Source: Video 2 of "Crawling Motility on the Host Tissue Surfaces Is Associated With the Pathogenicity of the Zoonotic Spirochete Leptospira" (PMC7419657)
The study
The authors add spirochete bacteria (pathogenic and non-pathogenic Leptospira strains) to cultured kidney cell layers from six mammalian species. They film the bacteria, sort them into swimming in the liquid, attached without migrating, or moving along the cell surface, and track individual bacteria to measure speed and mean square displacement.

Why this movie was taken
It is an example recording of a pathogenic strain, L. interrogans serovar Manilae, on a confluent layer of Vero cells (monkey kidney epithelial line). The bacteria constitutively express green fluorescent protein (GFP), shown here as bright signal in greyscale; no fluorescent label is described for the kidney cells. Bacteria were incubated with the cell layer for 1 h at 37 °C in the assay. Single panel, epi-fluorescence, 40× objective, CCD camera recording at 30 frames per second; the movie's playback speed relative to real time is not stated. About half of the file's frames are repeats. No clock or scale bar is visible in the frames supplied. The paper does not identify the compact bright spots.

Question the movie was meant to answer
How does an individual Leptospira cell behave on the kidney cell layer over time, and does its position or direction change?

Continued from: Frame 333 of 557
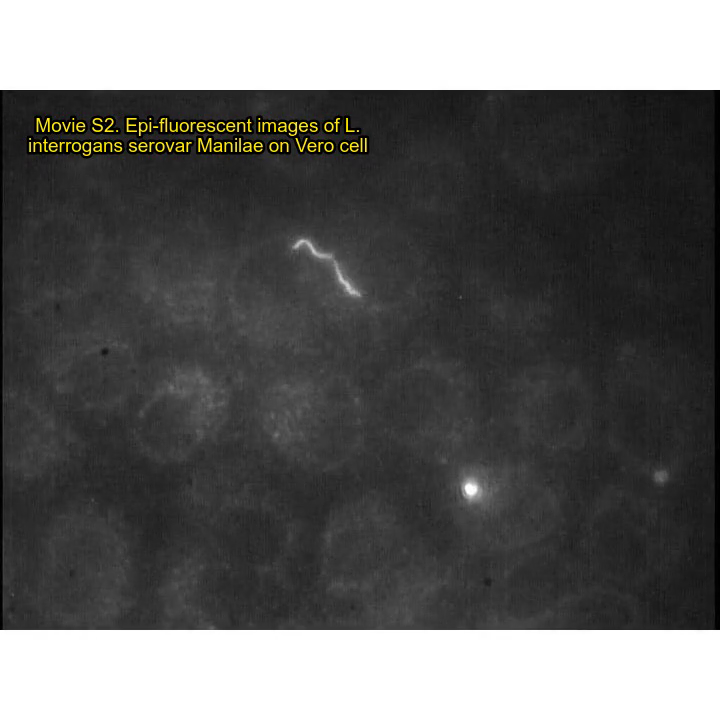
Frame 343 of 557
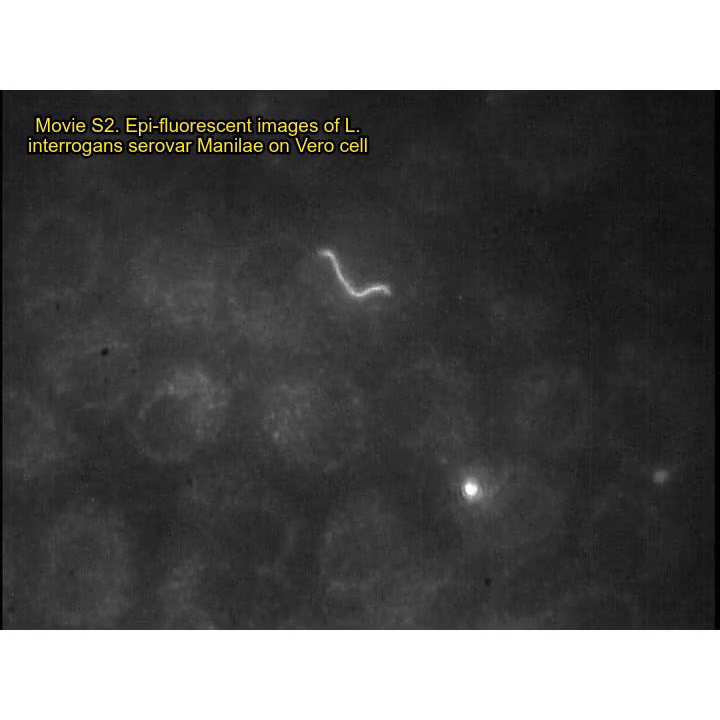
The bacterium crawls on without reversing, and its front breaks out of the previous heading, turning sharply away from the host outline it had been descending. The tip gains over a third of a body length while the rear advances a similar or slightly greater amount, so the closing-up seen just before has stopped, as expected if a briefly held front has come free.

The crest bend disappears once the tail has passed it. The upper shoulder of the new S-bend stays in place as body slides through, and the tip's former position becomes another corner. My last note treated that S-bend mainly as buckling, but the leader probably also laid down part of it as a path held by surface contacts.

The leading half becomes smoother while still leading, further weakening a link between fine waves and leadership; relief of compression is a better fit here. The turn may reflect a new adhesive hold, the flagellar bend of the tip, or the contour of a neighbouring Vero cell. The tip finally hooks slightly, without retreating.

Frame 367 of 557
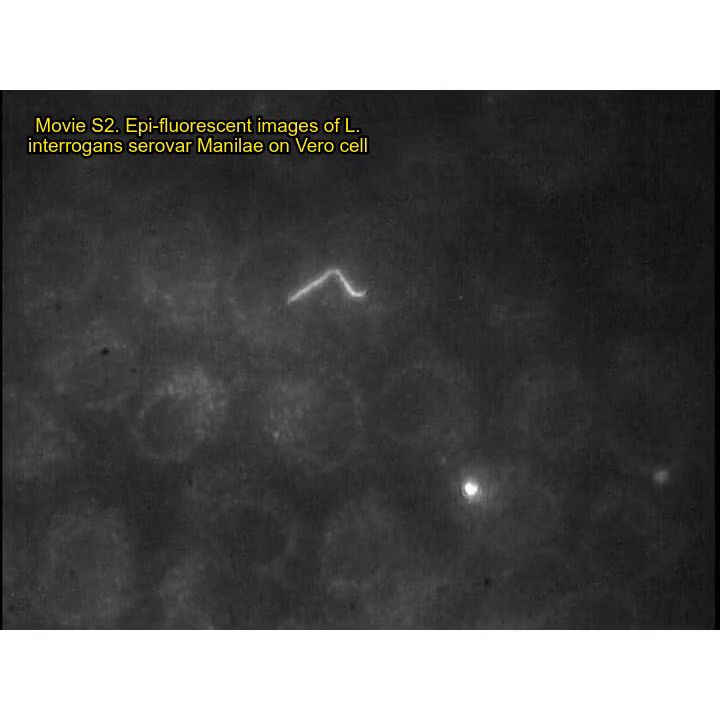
The bacterium reverses again, so its former tail now leads, out across the rounded host outline. The old front first gains about a quarter of a body length and curls into a hook as the tail is drawn in. It then uncurls and withdraws along its own track, while the opposite end extends for more than half a body length in a similar number of frames, so the backward run is roughly twice as fast. The lower bend stays fixed on the host layer as the body slides through it both ways, good evidence of surface contact.

The new leader does not retrace its way in. It leaves along the direction its hooked tail tip was already pointing, so the end's shape at reversal probably helps choose the next heading. A curled front has now preceded several reversals. Mechanical resistance might favour motor switching, but both could simply reflect the same flagellar change. The new front is nearly straight, which further separates fine waves from leading.

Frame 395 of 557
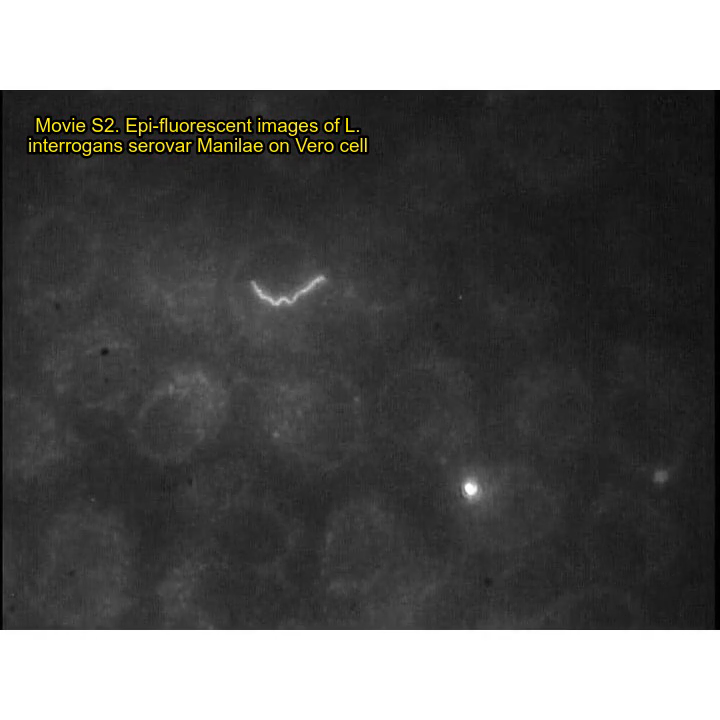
The bacterium keeps the same end leading and crawls on for about half a body length at a fairly even pace, without reversing. Its leader veers off the straight heading and curves back toward the rounded host outline, while the rear is drawn over the old corner. That corner stays fixed until the tail passes, then disappears, again as expected for sliding along surface contacts.

The straight front in my last note was only temporary. Soon after the run resumes, the leading part becomes wavy, so delayed reshaping by the flagellar motor after reversal remains possible. But the most distinct wave, a small notch, forms near where the tip had been and stays at that place on the host layer while body slides through it. At least this wave is therefore probably part of the path, set by a local contact, a surface irregularity or brief buckling, rather than a spiral carried by the end. The finer ripples could still reflect flagellar bending. The leader's turn again returns the bacterium to ground it has already explored.

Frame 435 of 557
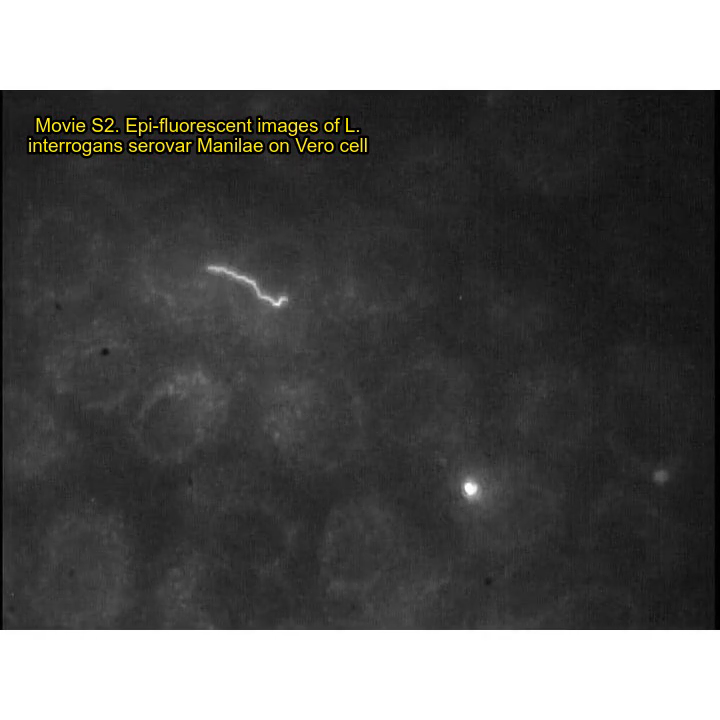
The bacterium keeps the same end in front and slides about half a body length without reversing, so it has now held one direction through two intervals. Both ends advance by nearly equal amounts and slow together in a brief mid-run pause. The body therefore moves as a unit, without the earlier buckling, as expected if grip and thrust are balanced along it.

The leader abandons its curve toward the rounded host outline and turns outward. The place where its tip turned becomes a corner that the following body passes through. Again the tip seems to choose the route, by its flagellar bend or a new adhesive hold, rather than the host contour simply steering it.

The notch stays in place until the tail reaches it, leaving the tail hooked there. The finer ripples along the front also hold their places on the host layer once the tip has made them. This strengthens the reading of both as part of the path rather than a travelling wave, though a bent tail end may add to the present hook.

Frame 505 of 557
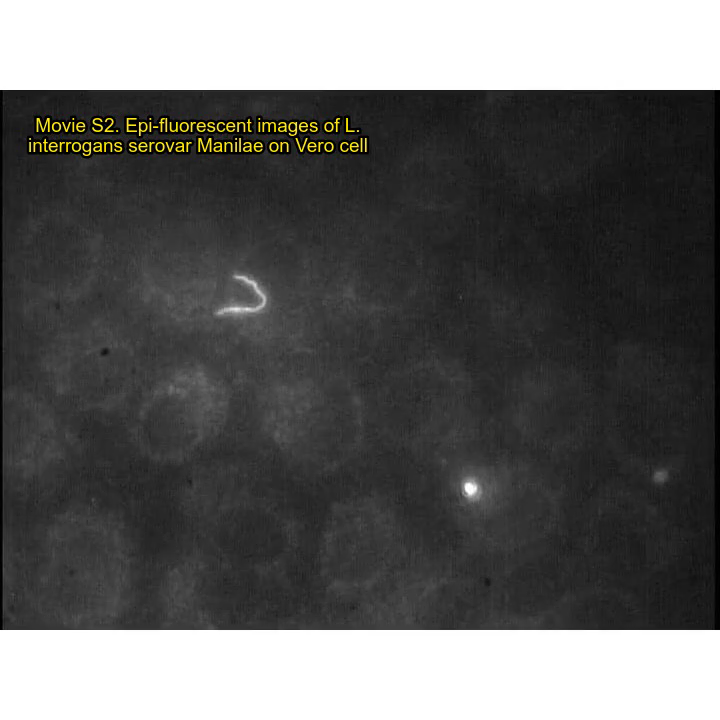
The bacterium reverses again: it creeps forward about a third of a body length, curls its leading tip down toward the rounded host outline, then backs away as the former tail takes over. The new run covers more than half a body length at a fairly even pace. The old front retreats along its own track while the new leader turns inward and folds the body into a U. The bend of that U stays nearly fixed on the host layer as body slides through it, so this is surface crawling, not a flexing pivot.

The tail lost its hook before the reversal, and the new leader does not re-enter the notch. Nor does it simply follow the slant of its own tip: it drops more steeply at once, then swings inward, so the heading is chosen after the reversal, probably by the newly leading end bending or gripping. Its arm is comparatively smooth, while the ripples on the old arm stay in place on the host layer until that end has been drawn past them. Ripples therefore mark ground already crossed, not which end leads. A curled front again precedes reversal, but whether it is cause or consequence of motor switching remains open.

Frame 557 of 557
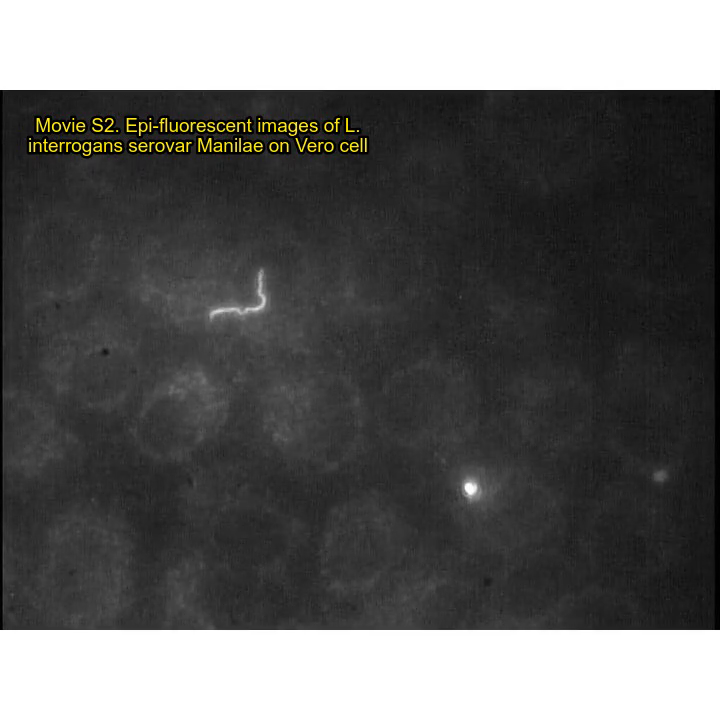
The bacterium reverses once more, so it ends the movie still crawling and still changing direction. At first the front turns sharply downward and draws the upper arm through the U's bend for about 0.4 of a body length, slowing near the end. Then the tail takes the lead, extends upward for about a third of a body length, and pulls the old front back through its corner, somewhat faster than it went in.

A small notch forms mid-body and stays in place on the host layer while the body slides through it in both directions, which again points to a local grip or surface feature. The new leader does not retrace its old inward slant, but leaves along the way its shortened end pointed. The front had curled long before this reversal and kept advancing, which weakens curling as an immediate trigger; spontaneous motor switching remains likely.

With no detachment seen, repeated reversals and re-aimed ends turn much crawling into local exploration. The Vero cells show no visible response.

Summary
A single GFP-expressing *Leptospira interrogans* crawls over the Vero layer throughout, repeatedly swapping its leading end. Real time is unknown, so times are frame numbers. From other work, a periplasmic flagellum at each end bends that end and turns the helical body. Crawling on surfaces is driven by body rotation, without slip, and is mediated by mobile adhesive outer-membrane components such as lipopolysaccharide (PMC8837006).

The bacterium first follows a rounded host outline (frames 1–29), halts briefly (about 30–41), then reverses by frame 65. It loops across its own tail by frame 101, coils tightly by frame 129 and reverses again by frame 183. After a brief back-and-forth shuttle (183–217), further reversals appear by frames 251, 325, 367, 505 and 557, with longer one-way runs between, as in frames 367–435. The body mostly slides through bends that stay fixed on the host layer, but sometimes buckles when its ends advance unequally (29–33, 327–333). Roughly ten body lengths of travel leave it only about 0.8 of a body length from its start. The Vero cells show no visible response.

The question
The bacterium changes both position and direction: it crawls along the host surface, reverses about nine times if both turns of the shuttle count, and turns often. Frames 1, 101, 287, 343 and 557 show the changing positions and shapes; the notes to frames 65, 183, 217, 251, 325, 367, 505 and 557 record the reversals. Fixed bends and nearly continuous focus favour crawling over swimming or static attachment.

The movie answers clearly for this individual, but only partly for the strain. It cannot give speed or mean square displacement without a time and length scale. Each odd frame repeats the even frame before it, so only changes over two frames or more can be read. Contact is inferred, since no side view or host-membrane label shows it.

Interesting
First, the tip seems to lay down a path that the body follows through fixed bends. This holds even for the fine waves: at 255–325 they stay in place on the host layer through an advance and a retreat, and vanish as the end is drawn past them. They are not carried by the leading end, though slight ripples at 333–343 faded in place and may have been compression. Distributed adhesion, host relief, or a slip-free screwing motion could all keep the path fixed. I am confident of the pattern, less of the cause. High-speed imaging on cells and coated glass, a host-membrane label and adhesin mutants would test it.

Second, reversal often re-aims the search, because the new leader usually leaves the old track. Its tip's earlier direction predicts the new heading only sometimes: well at 557, roughly at 367, but not at 65, 183, 325 or 505. Confidence is high for re-aiming, low for the tip's earlier direction choosing the heading. Many tracks, compared with chance, would help.

Third, curled fronts preceded several reversals, but not all, so a mechanical trigger is a low-confidence idea. From other work, swimming reversals increase in viscous media and may act as trial and error at a gel border (PMC8837006). Chemotaxis-signalling mutants and surfaces of different stiffness could separate contact-induced from spontaneous switching.

